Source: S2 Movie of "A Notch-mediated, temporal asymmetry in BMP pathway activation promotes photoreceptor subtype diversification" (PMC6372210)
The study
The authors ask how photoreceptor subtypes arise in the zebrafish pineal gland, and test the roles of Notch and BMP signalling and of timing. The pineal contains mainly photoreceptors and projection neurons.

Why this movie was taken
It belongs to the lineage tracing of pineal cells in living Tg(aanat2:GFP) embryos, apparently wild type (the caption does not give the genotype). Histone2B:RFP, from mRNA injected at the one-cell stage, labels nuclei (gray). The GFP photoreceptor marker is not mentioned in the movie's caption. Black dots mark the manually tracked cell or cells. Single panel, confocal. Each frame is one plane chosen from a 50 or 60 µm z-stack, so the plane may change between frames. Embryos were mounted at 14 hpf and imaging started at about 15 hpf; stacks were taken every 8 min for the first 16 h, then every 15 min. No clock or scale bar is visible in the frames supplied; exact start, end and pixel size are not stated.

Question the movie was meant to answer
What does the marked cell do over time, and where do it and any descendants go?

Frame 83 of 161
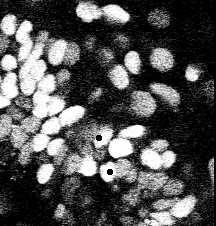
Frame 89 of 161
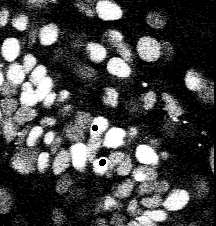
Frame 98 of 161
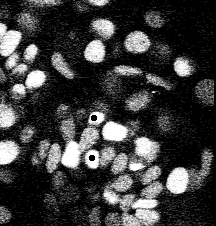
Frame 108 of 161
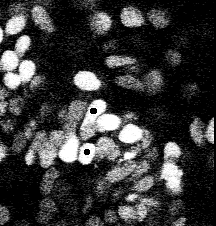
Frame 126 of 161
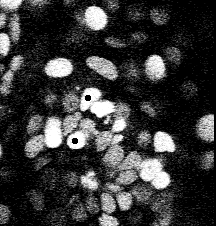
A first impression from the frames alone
The sister cluster turns slowly in one direction over many hours. The notes report spacing after the sisters part, but not direction. Judged by eye from the dots, the line joining the sisters leans about 20 degrees one way at frame 83, is near upright at 92-101, leans about 17 degrees the other way by 115-126 and about 25 degrees by 161. That is roughly 45 degrees over about 15 h, nominally, with small fluctuations. The bright companion of the first sister turns around it in the same sense, from beside it at 92-126 to directly beneath it at 151-161. Between 126 and 147 the second sister's bright neighbour also shifts around it in that sense, so its 'departure' may belong to the same turning. The companion turns more than the sister line, so this is shear or swirling, not rigid rotation. The covering nuclei above do not turn with it between 126 and 146; their line tilts slightly the other way. The epithalamus is known to develop left-right asymmetry at about these stages, when parapineal cells leave the midline. A link to asymmetric remodelling is a guess.

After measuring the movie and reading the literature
Sister cells' line tilts; no group turn
In one fish embryo's pineal gland, the line joining two sister cells tilts about 35 degrees clockwise on screen and some neighbours swing the same way, but at different times and not as a group turning together.

Two sister cells in the forming pineal were said to turn slowly, with their neighbours, in one direction for about 15 h. The decisive test, registration of full 3D stacks, cannot be run: only one reconstructed plane per time point is available. All counts below come from one sister pair and three neighbours in one embryo, except where other movies are named.

The sister line does tilt clockwise on screen, from about +10 to -23 degrees, so 33-35 degrees rather than 45. It is not steady. About 28 degrees come in frames 84-115, nominally 4 h; it then pauses, and about 6 follow in the last 8.5 h. Before frame 83 it drifted the other way.

The neighbours swing in the same sense, but later. While the sister line turned, the bright companion kept its direction; it moved beneath sister 1 after frame 126, with 23-25 degrees of that at a splice between frames 126 and 127. Sister 2's bright neighbour swung about 50 degrees, mainly in frames 131-147, which supports the reader's idea about its departure.

Is it a group turn? In the first phase 5 of 10 landmark pairs turn clockwise and 5 turn slightly back. Adding a common rotation does not help predict a left-out landmark in either phase. My own preferred alternative, tissue strain, helped in the first phase only, so I do not claim it generally. The second phase is less clear: 5 of 6 pairs turn clockwise, fitted rotation is 16 degrees (28 in an affine fit), nearby nuclei give 10 +/- 5, and the covering nuclei tilt 5 degrees the other way, as the reader said. A modest local shear there is possible. Whole-field tilt, about 6 degrees, is too small to explain the sister line.

In other movies, S3 turns about 36 degrees clockwise, S1 shows no steady trend, and S4 swings only when the sisters nearly touch. Thus 2 of 3 wild-type pairs go clockwise: too few to claim handedness. Relative to the body axis the two clockwise pairs behave differently, one moving towards it and one away (inference).

The paper uses these movies for lineage and BMP timing. S4 Fig shows this dataset's endpoints: sister 1 GFP-negative at the edge, sister 2 the photoreceptor. The nearest paper opened describes parapineal cells leaving while pineal cell types are called non-migratory.

Seen: changing neighbour directions in two phases. Untested: cause, depth, compaction, laterality. The likeliest reading is ordinary local rearrangement.

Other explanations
1. Local shear or swirl with a fixed sense: about 0.2. For: the phase 2 results above; S3 also turns clockwise. Against: it is not one event with the sisters' turn (phase 1 pairs 5 of 10; near field +2.7 +/- 7.7); one embryo; S1 does not follow.
2. Plane choice, depth tilt or splice as main cause: about 0.1. For: one plane per time point, a 23-25 degree companion step at 126/127. Against: the sister line turns within 84-115 without a large step, and neighbours move on after 128. Not excludable without stacks.
3. Whole-embryo rotation alone: about 0.02. Outer field about 6 degrees in total, against a 33-35 degree sister turn.
4. Left-right asymmetric remodelling: about 0.03. No laterality test possible. With anterior upper left (S4 Fig) this sister line moves away from the anterior-posterior axis; in S3 (anterior up, Fig 6) it moves towards it: no shared axial rule in 2 pairs (inference).

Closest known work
Nearest opened: PMC4958332 (passages). Same organ and stages: pineal anlage fusing at 13 hpf, parapineal precursors gathering at its anterior end by 24 hpf and migrated by 36 hpf; photoreceptors and projection neurons called non-migratory. Left as new: only a description that a sister pair and its neighbours change places in such an organ, in one movie.
PMC6372210 (source, opened): same movie, lineage only.
PMC7375831 (passages): cells tracked into the pineal up to 26 somites; earlier stage.
PMC6733574 (passages): parapineal migration and rosette; different cells.
PMC9780773 (passages): later parapineal-habenula intermingling.
PMC3909122 (abstract opening only, not opened): parapineal positioning and Sox2.
Searches in checks found no pineal cluster rotation; open titles and abstracts only.

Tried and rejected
Steady 15 h turn: rejected; most of the sister turn is over by about frame 115. Rigid group rotation: no predictive gain in 2 of 2 phases. Pure strain: supported in phase 1 only. Whole-field tilt alone: rejected. Blob rotation: passes a positive control but cannot resolve less than about 8 degrees in phase 1. My draft statements that every turning pair goes clockwise and that embryo orientation hides the sense were wrong and are removed. Frames 4-60 not used: the dot detector mis-assigns some frames.

